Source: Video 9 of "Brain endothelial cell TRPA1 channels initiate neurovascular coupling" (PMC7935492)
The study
The authors dissect small vessel trees from mouse brain, an arteriole with its attached capillaries, mount and pressurise them in a bath, and apply drugs locally to the capillary ends from a micropipette. They test how signals are started and passed on in the capillary endothelium.

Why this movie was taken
It is the last of three recordings testing the role of extracellular calcium in the response to ATP: in normal bath solution, in calcium-free solution, and, here, after 2 mM calcium was put back. The vessels come from Cdh5-GCaMP8 mice, which express the calcium sensor GCaMP8 only in endothelium (shown in grey, brighter when calcium rises). Single panel, widefield epifluorescence, 20x objective. ATP (10 µM) is puffed onto the distal capillary ends after 10 s; the pipette is not marked in the first and last frames. The printed clock runs from 00:00 to 01:00, apparently min:s. Scale bar 50 µm.

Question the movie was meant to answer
With calcium back in the bath, does endothelial calcium change after ATP is applied, and if so when and where?

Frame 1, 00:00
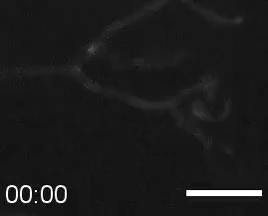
The endothelium of this dissected mouse brain vessel tree is at rest, about ten seconds before ATP arrives. A stem vessel, presumably the side nearer the arteriole, forks into capillary branches, and the lower one divides again into curled, cut distal ends where ATP will be applied. Only endothelial cells carry GCaMP8, so mural cells are invisible and brightness reports endothelial cytosolic calcium.

In endothelium generally, ATP acts on Gq-coupled P2Y receptors. Phospholipase C then makes IP3, which releases calcium from the endoplasmic reticulum, while calcium entering through plasma membrane channels can sustain the rise and refill the stores. ATP-gated P2X channels would instead admit calcium directly. With 2 mM calcium restored after the calcium-free test, the experiment asks whether the response returns, but recovery alone would not separate direct entry from release by refilled stores.

For now the endothelium glows faintly along most branches, consistent with low resting calcium. A small brighter patch just beyond the first fork, on the upper branch, may be one cell with raised calcium, or simply a cell body or more sensor in the light path; a single frame cannot tell. Uneven focus also makes brightness comparisons between branches unreliable.

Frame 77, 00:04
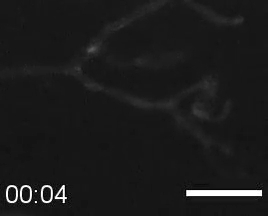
The endothelium stays at rest through these first four seconds, with no calcium rise or travelling wave in the stem or in any branch, and the curled distal ends remain as faint as before. Putting 2 mM calcium back therefore does not by itself set off visible activity here. Calcium entry and leak are probably balanced by the pumps that export calcium or return it to the endoplasmic reticulum, though dim GCaMP8 in widefield could miss very small local events.

The patch beyond the first fork keeps its place and roughly its brightness. That argues against a brief calcium transient and fits a thicker cell region or more sensor, although one cell holding steadily raised calcium remains possible.

A quiet baseline, if it lasts until the puff at 10 s, would make a later rise starting at the distal ends easier to attribute to ATP.

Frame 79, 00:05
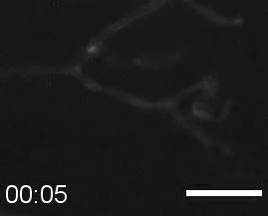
The endothelium remains at rest. The clock has turned from four to five seconds, but only about 0.13 s has passed, and in that time no branch brightens, no wave enters from the curled distal ends, and the GCaMP8 signal in the stem stays as faint as before. So short a step can exclude a fast calcium jump, such as a cell firing off its stores at once, but not a slow drift. The patch just beyond the first fork holds its place and brightness. Cytosolic calcium therefore still looks steady with 2 mM calcium back in the bath and about five seconds to go before ATP, which says nothing yet about whether the response has recovered.

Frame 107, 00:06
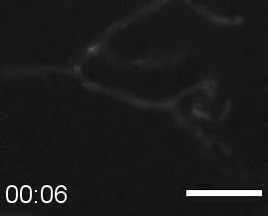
Most of the endothelium is still at rest at six seconds: GCaMP8 stays uniformly low along the stem and the branches, and no calcium rise starts at the curled distal ends or travels toward the fork. The patch beyond the first fork looks marginally softer, but the difference is no larger than frame-to-frame flicker.

The exception is the separate distal segment beyond the upper branch. It brightens by roughly a sixth over background at about 6.4 s and keeps the gain, while its neighbours do not follow. This may be a small spontaneous calcium rise in one or two cells, perhaps through calcium entry at a cut end, or a slight shift of that segment in depth.

With more than three seconds left before ATP, the restored calcium supports no activity that spreads. Elsewhere entry and removal are probably still in balance, although a cytosolic sensor cannot read how full the endoplasmic reticulum stores are.

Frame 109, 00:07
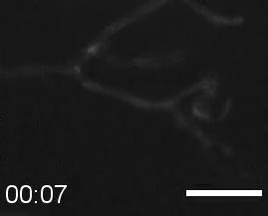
The endothelium did not visibly change: GCaMP8 stays low in the stem, both branches and the curled distal ends, and the patch beyond the first fork keeps its place and brightness. Only about 0.13 s separates this moment from the last, although the clock has turned to seven seconds, so it rules out a sudden event but not a slow one. With about three seconds left before ATP, no segment along the main branches is showing a calcium rise that could later be mistaken for the start of the response.

The vessel also keeps its position. Seven mostly quiet seconds cannot rule out slow or infrequent spontaneous calcium events, which could occur less often than this baseline can sample.

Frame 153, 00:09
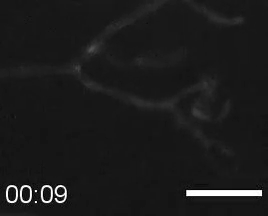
Nearly all the endothelium stays at rest between seven and nine seconds: GCaMP8 does not rise in the stem, the branches or the curled distal ends, and the patch beyond the first fork stays steady. Just before nine seconds a small spot at the fork brightens by about a fifth over background and then partly settles. It could be a brief local calcium event in a cell at the branch point, or that cell edging into focus; nothing spreads from it into the stem or branches.

This is the last of the baseline, with ATP about to follow. If the pipette is already at the distal ends, which the frames do not show, ATP is probably not leaking onto these cells at a level that raises calcium visibly, although leakage that had desensitised their receptors would also look quiet. The baseline therefore contains small local fluctuations but no travelling rise, so a rise that recruits several segments soon after ten seconds would most likely be due to the puff, though its pressure could also stimulate the cells mechanically.

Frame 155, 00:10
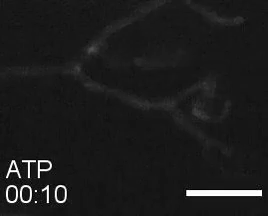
The distal endothelium is now being exposed to ATP, as the label marks, but it has not yet responded. This is the first labelled moment, only about 0.13 s after the last unlabelled one, and GCaMP8 in the curled ends, the branches and the stem is still at the baseline level.

This is too early to call a failure to respond. The puff must first reach the cells. If P2Y receptors dominate, Gq and phospholipase C must then build up enough IP3 to open the endoplasmic reticulum release channels, which in other cells often takes from under a second to several seconds. P2X channels would admit calcium with less delay, but one frame at the onset, with ATP's arrival time unknown, cannot separate the two routes. GCaMP8 sensors follow calcium quickly, so the sensor itself is unlikely to be hiding a large rise.

Nor can this moment test for a mechanical response, because the pressure pulse may only just have begun.

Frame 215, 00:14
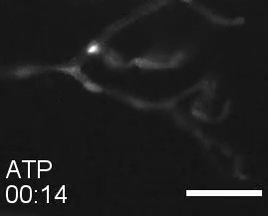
The endothelium responds to ATP, so with calcium back in the bath a clear response is present. GCaMP8 rises first in the lowest distal tip, within half a second of the label. The middle capillary follows from about 11 s, the patch beyond the first fork from about 11.5 s, the start of the lower branch at about 12.5 s, and the fork and a stretch of stem at 13.3 to 13.6 s. Successive cells light up while gaps between them stay dim, suggesting cell-by-cell recruitment.

The tip's early rise fits ATP arriving at the distal ends, but the middle capillary is too distant and too quick for the order to be simple. ATP drifting over the tree would reach separate branches almost together, whereas signalling between neighbours should follow the vessels.

The delays could fit P2Y-driven store release or P2X entry. In other work on brain capillaries, propagating calcium signals needed P2X receptors (PMC8151290). In this same tree without bath calcium, the ATP application gave no visible rise, which favours a route needing outside calcium or stores refilled from it.

The upper branch and curled ends brighten only modestly so far.

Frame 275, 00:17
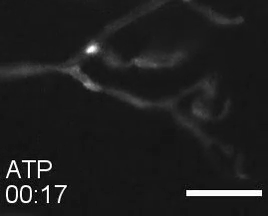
The calcium rise keeps recruiting endothelium, and the first cells to respond begin to recover. GCaMP8 climbs along the stem in two steps, at about 13.9 s and again near 15.3 s when its farther stretch joins, and peaks near 16.6 s. The middle of the lower branch fills in until about 17.8 s, and the short link between the fork and the patch becomes visible. Signal also rises modestly past the second division and in the curled ends, by roughly 40 to 65% above their resting level, so these cells do take part, later and more weakly. The separate distal segment beyond the upper branch brightens slowly as well.

The middle capillary is slightly past its peak while the patch and fork stay high. Pumps returning calcium to the endoplasmic reticulum or exporting it probably now exceed supply in some cells, while release or entry sustains others. This staggered timing fits cells responding with different delays, but cannot separate ATP spreading to the stem from signalling between neighbours. A plateau would suit entry from the restored bath calcium, though three seconds is too short to show one.

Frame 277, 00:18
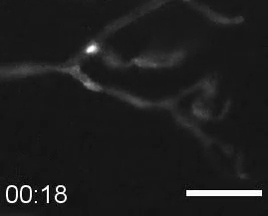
The endothelium holds the calcium pattern it had a moment ago as the ATP label disappears, which probably marks the end of the puff after about eight seconds. Only about 0.13 s has passed, so no visible change is expected: GCaMP8 stays high in the patch beyond the first fork and raised in the middle capillary, the lower branch, the fork and the stem.

The label's end will not match the end of ATP at the cells exactly. ATP already around the vessels must diffuse away or be broken down by ectonucleotidases, and IP3 and open calcium channels can outlast receptor activation. The stem had already passed its peak before the label went, so its fall began without waiting for the end of the puff, perhaps through receptor desensitisation, falling IP3 or stronger pumping. How quickly each segment recovers from here will show how far the rest of the response depends on continued ATP.

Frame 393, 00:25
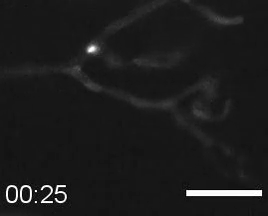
Most of the endothelium is now recovering, with the calcium rise fading over about seven seconds after the ATP label disappeared. The stem loses half its rise by about 21 s and is faint by 24 to 25 s. The middle capillary, the fork and the start of the lower branch reach half by 21 to 24 s, and the lowest distal tip fades with them. As ATP is diluted or broken down, receptor drive probably falls, letting pumps in the endoplasmic reticulum and plasma membrane clear the cytosol. Most segments therefore sustain no high plateau despite the restored 2 mM calcium, although entry may also depend on ATP remaining bound to its receptors.

Recovery is uneven. The lower branch near its second division peaks only at about 20 s and then holds. The patch beyond the first fork peaks near 19 s and has lost about a quarter of its rise, with its brightest core still saturated, so its true fall may be larger.

The separate distal segment beyond the upper branch does the opposite, brightening slightly further. Its cells may still be gaining calcium, or the segment may be shifting in focus. No new wave appears along the main branches.

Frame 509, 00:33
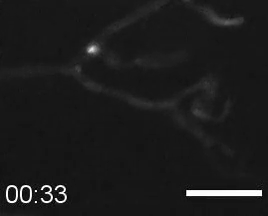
The endothelium continues to clear calcium, and the slowest cells along the branches now lag clearly behind. GCaMP8 in the patch beyond the first fork keeps declining from 25 to 33 s, down to roughly half its peak rise, while neighbouring segments approach rest. Its cell or cells probably held raised calcium longer because they had more IP3, lingering entry or slower pumping.

The middle capillary, an early responder, fades close to its faint resting level. The fork and the start of the lower branch also dim, and the lowest distal tip is almost lost. The stem was already faint and changes little. Bleaching is an unlikely cause, because the upper branch does not dim in parallel.

The separate distal segment beyond the upper branch grows brighter while everything else fades. A rise in its total signal, with only slight narrowing, fits calcium accumulating there, perhaps by sustained entry at a cut end, better than focus alone, though focus may contribute.

Along the main branches no segment is recruited again, so the restored bath calcium supports no second wave or oscillation there so far. This decay fits fading receptor drive, but does not reveal whether the original calcium came from stores or entry.

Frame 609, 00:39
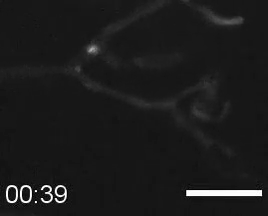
The endothelium is in the slow tail of its recovery, except that the patch beyond the first fork still has a real load to clear. Its GCaMP8 signal loses about two fifths of its remaining rise over these six seconds, mostly between 35 and 38 s, then pauses, and it stays the brightest spot along the branches that responded. The fall comes in steps rather than as one smooth decay, which could reflect more than one cell recovering in turn, or small residual releases.

The middle capillary loses a little more signal, while the lower branch and stem are already close to their faint resting level and barely change. Fading receptor drive probably leaves the pumps with little excess calcium to remove there.

The separate distal segment beyond the upper branch stays bright and gains a little, so bleaching does not explain the decline elsewhere. Its cells may be holding calcium through sustained entry, or the segment may have come into better focus.

Along the main branches no segment lights up again. About 20 seconds after the ATP label disappeared, the restored bath calcium supports neither a second wave nor a high plateau across the tree.

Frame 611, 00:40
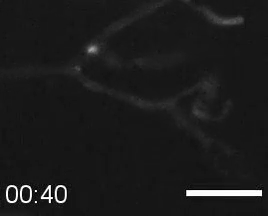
The endothelium did not visibly change. Only about 0.13 s has passed, although the clock has turned to 40 seconds. GCaMP8 stays low in the stem, the middle capillary and the lower branch, the patch beyond the first fork holds its level and remains the brightest spot along the branches that responded, and the separate distal segment stays bright. The slightly altered texture of the lower branch and of the small spot at the fork is no larger than flicker.

So short a step says little about recovery. The patch still stands well above its level before ATP, so pumps are probably still removing calcium there, too slowly to see over this step. No cell is newly recruited.

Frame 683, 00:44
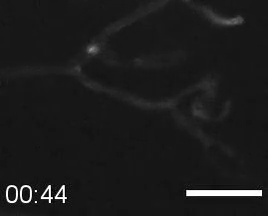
The endothelium along the main branches stays in its slow recovery tail, with the last cells still clearing calcium unevenly. GCaMP8 in the patch beyond the first fork dips, recovers slightly near 43.5 s and then begins to fall again, losing about a third of its remaining rise overall. Such small reversals could be minor calcium release or entry in one cell, but they do not spread. The part of the middle capillary nearest the patch returns to its resting level, while the stem, the lower branch and the curled ends hold theirs.

A small spot in the middle capillary stands out from its dim surroundings. It is no brighter than it was before ATP, so it is probably a cell body or thicker region reappearing as the diffuse signal fades, not renewed activity.

The separate distal segment beyond the upper branch reaches its highest level so far, against the trend everywhere else. Sustained calcium entry in its cells, perhaps at a cut end, or a shift in focus could explain it.

About 26 seconds after the ATP label disappeared, there is still no second wave, consistent with a response that needed ATP to start it.

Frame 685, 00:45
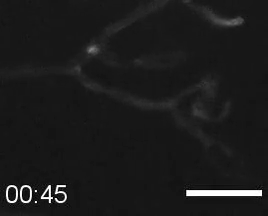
The endothelium did not visibly change, because only about 0.13 s has passed since the last moment, although the clock has turned to 45 seconds. GCaMP8 stays low in the stem, the middle capillary, the lower branch and the curled ends, and the separate distal segment stays bright. The patch beyond the first fork remains the brightest spot along the branches that responded and still stands above its level before ATP, so it has probably not finished clearing its calcium.

The small spot in the middle capillary keeps its place and brightness, again as expected of a cell body or thicker region.

Most cells along the main branches therefore look close to rest about 27 seconds after the ATP label disappeared, with the patch and the separate segment as exceptions. Whether they could answer a second puff is not tested here.

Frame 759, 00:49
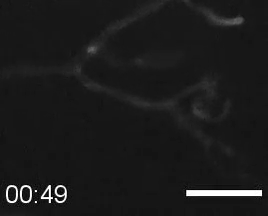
The endothelium is finishing its recovery, and the patch beyond the first fork now clears most of the calcium it still held. Over these five seconds its GCaMP8 signal loses about two thirds of its remaining excess and its bright area shrinks, with a brief pause near 47 s. It is probably the last cell or group of cells along the main branches to bring supply below what the pumps can remove.

The small spot at the fork and the curled ends also dim slightly, which only brings them back to about their level before ATP, so bleaching need not be invoked, though a small focus change is possible. The small spot in the middle capillary stays at its resting brightness, which further weakens the idea of a local calcium event.

The separate distal segment beyond the upper branch remains bright and shows no comparable recovery. No cell is newly recruited about 31 seconds after the ATP label disappeared.

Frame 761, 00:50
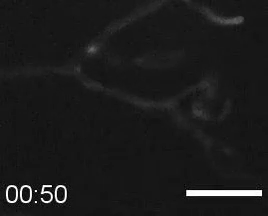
The endothelium did not visibly change. Only about 0.13 s has passed, although the clock has turned to 50 seconds. GCaMP8 stays low in the stem, the middle capillary, the lower branch and the curled ends, the patch beyond the first fork keeps a small excess, and the separate distal segment stays bright. The patch looks a little softer and the small spot in the middle capillary less distinct, but both differences are within flicker, so they do not show a further fall in calcium.

The slow decline seen up to 49 s may still be going on, because pumps clearing a small remaining excess would lower the signal too little to see in so short a step. About 32 seconds after the ATP label disappeared, no cell has been newly recruited, so calcium in the bath does not restart the response without a new puff.

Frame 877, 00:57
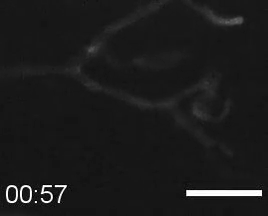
The endothelium along the main branches is back to rest, with the patch beyond the first fork completing the slowest recovery. Its GCaMP8 signal falls slightly over these seven seconds and by about 55 to 57 s reaches the level it had before ATP. The small spot in the middle capillary, the stem and the lower branch hold their faint resting level. Pumps have probably removed the last excess calcium from the patch; the other segments have not fallen below where they started, so bleaching contributes little.

The lowest distal segment looks more continuous, but it sharpens without clearly brightening, so this is not evidence of a new calcium rise.

The separate distal segment beyond the upper branch is the exception, still more than twice as bright over background as before ATP. About 39 seconds after the ATP label disappeared, no cell has been newly recruited. With calcium back in the bath, ATP was followed by one transient rise that reversed along the main branches, which by itself shows neither whether the calcium entered from outside or came from stores.

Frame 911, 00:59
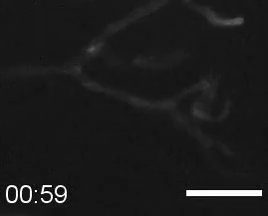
The endothelium did not visibly change between 57 and 59 seconds. GCaMP8 stays low in the stem, the middle capillary, the lower branch and the curled ends, and slight differences in sharpness along the branches are within flicker. The patch beyond the first fork keeps a small glow equal to the one it had before ATP, so that glow probably reflects cell shape or sensor content more than calcium waiting to be pumped out. Only the separate distal segment stays clearly brighter than at the start.

The main branches are therefore at rest about 41 seconds after the ATP label disappeared, with no second wave. With 2 mM calcium back, these cells gave one response, starting within half a second in the lowest distal tip and about a second after the label in the middle capillary, reaching the stem by about 13.6 s and then slowly reversing. In the calcium-free recording of this tree the ATP application raised no visible calcium signal, so the response depends on bath calcium, though that comparison cannot cleanly separate entry from stores that needed refilling.

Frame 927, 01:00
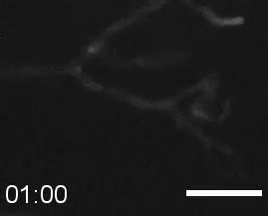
The endothelium did not visibly change in this last second: GCaMP8 stays low in the stem, the middle capillary, the lower branch and the curled ends, the patch beyond the first fork keeps its resting glow, and the separate distal segment remains bright. The slightly softer look of some segments is within flicker, so no cell is being recruited.

The recording stops with calcium export and uptake into the endoplasmic reticulum probably again balancing entry and leak along the main branches, about 42 seconds after the ATP label disappeared. That return to the starting pattern suggests cells that can still clear a calcium load, rather than damaged cells leaking calcium from the bath. The separate segment may be different, since it has not recovered, unless a change of focus explains its brightness. Nothing here shows that the receptors have regained sensitivity, since no second puff was given. For the movie's question, calcium did rise after ATP, but unevenly: strongly in the distal tip, middle capillary, patch, proximal lower branch, fork and stem, and only modestly in the curled ends and upper branch.

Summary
Brain capillary endothelium holds cytosolic calcium low by balancing entry and leak against pumps; ATP receptors can tip that balance through P2X-type entry or IP3-driven store release. Here GCaMP8 showed no travelling rise before ATP with 2 mM calcium restored, only small local changes in the separate distal segment (about 6.4 s) and at the fork (about 9 s). ATP was labelled from 10 s until about 18 s. Calcium rose first in the lowest distal tip (about 10.4 s), then in the middle capillary (about 11 s), the patch beyond the first fork (11.5 s), the start of the lower branch (12.5 s), the fork (13.3 s) and the stem (13.6 s, with a second step near 15.3 s). The curled ends and upper branch rose later and modestly. Most segments lost half their rise by 21 to 25 s. The patch peaked near 19 s, reached half only at about 35 s, and returned to its starting level by 55 to 57 s. The separate distal segment beyond the upper branch brightened slowly and did not recover.

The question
Yes: with calcium back, endothelial calcium rose after ATP, beginning about 10.4 s at the distal tip and spreading to the stem by about 13.6 s. Along the main branches it reversed by 60 s. The same tree responded in normal bath solution, with strong signals up to the fork but a weak and later one in the stem, and showed no visible rise in calcium-free solution. Together the three recordings show that the response needs bath calcium and that its loss is reversible. They do not prove direct entry, because calcium-free solution may also empty the stores. In another preparation from the study ATP gave a strong rise, and with the P2X blocker PPADS none was visible, which supports P2X entry, as does other work on propagating signals in these capillaries (PMC8151290); in a cultured human brain endothelial line, by contrast, ATP acts through P2Y2 receptors (PMC8128821). With no vehicle puff here, a mechanical contribution that also needs bath calcium remains possible.

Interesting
1. The separate distal segment brightens and stays bright to 60 s while the rest fades. Its total signal about doubles with only modest narrowing, which favours calcium over refocusing alone, but it began to brighten before ATP, and it stayed flat in the normal and calcium-free recordings. It could be sustained entry in a damaged cut end. Confidence is high for the brightening, low for the cause. Confocal stacks with a calcium-insensitive reference dye, then calcium removal during the plateau, would test this.

2. The patch holds calcium far longer than its neighbours, and falls in steps. It lies near a branch point, so it may be a specialised junctional cell, or one with more receptors or slower pumping. It was also the slowest to recover in the normal-calcium recording. Confidence is high for slow recovery, low for the cause. Compare decay at many junctions, and block SERCA or plasma membrane pumps.

3. Calcium reaches the stem about two and a half seconds after the middle capillary. Neighbouring cells may pass the signal on, or ATP may arrive directly: in the study's dye test, puffed Evans Blue spread over the capillary tree within a few seconds without reaching the arteriole. Confidence is high for the order, low for the mechanism. Track a dye in the pipette here, add apyrase near the stem, or block gap junctions or pannexin channels.

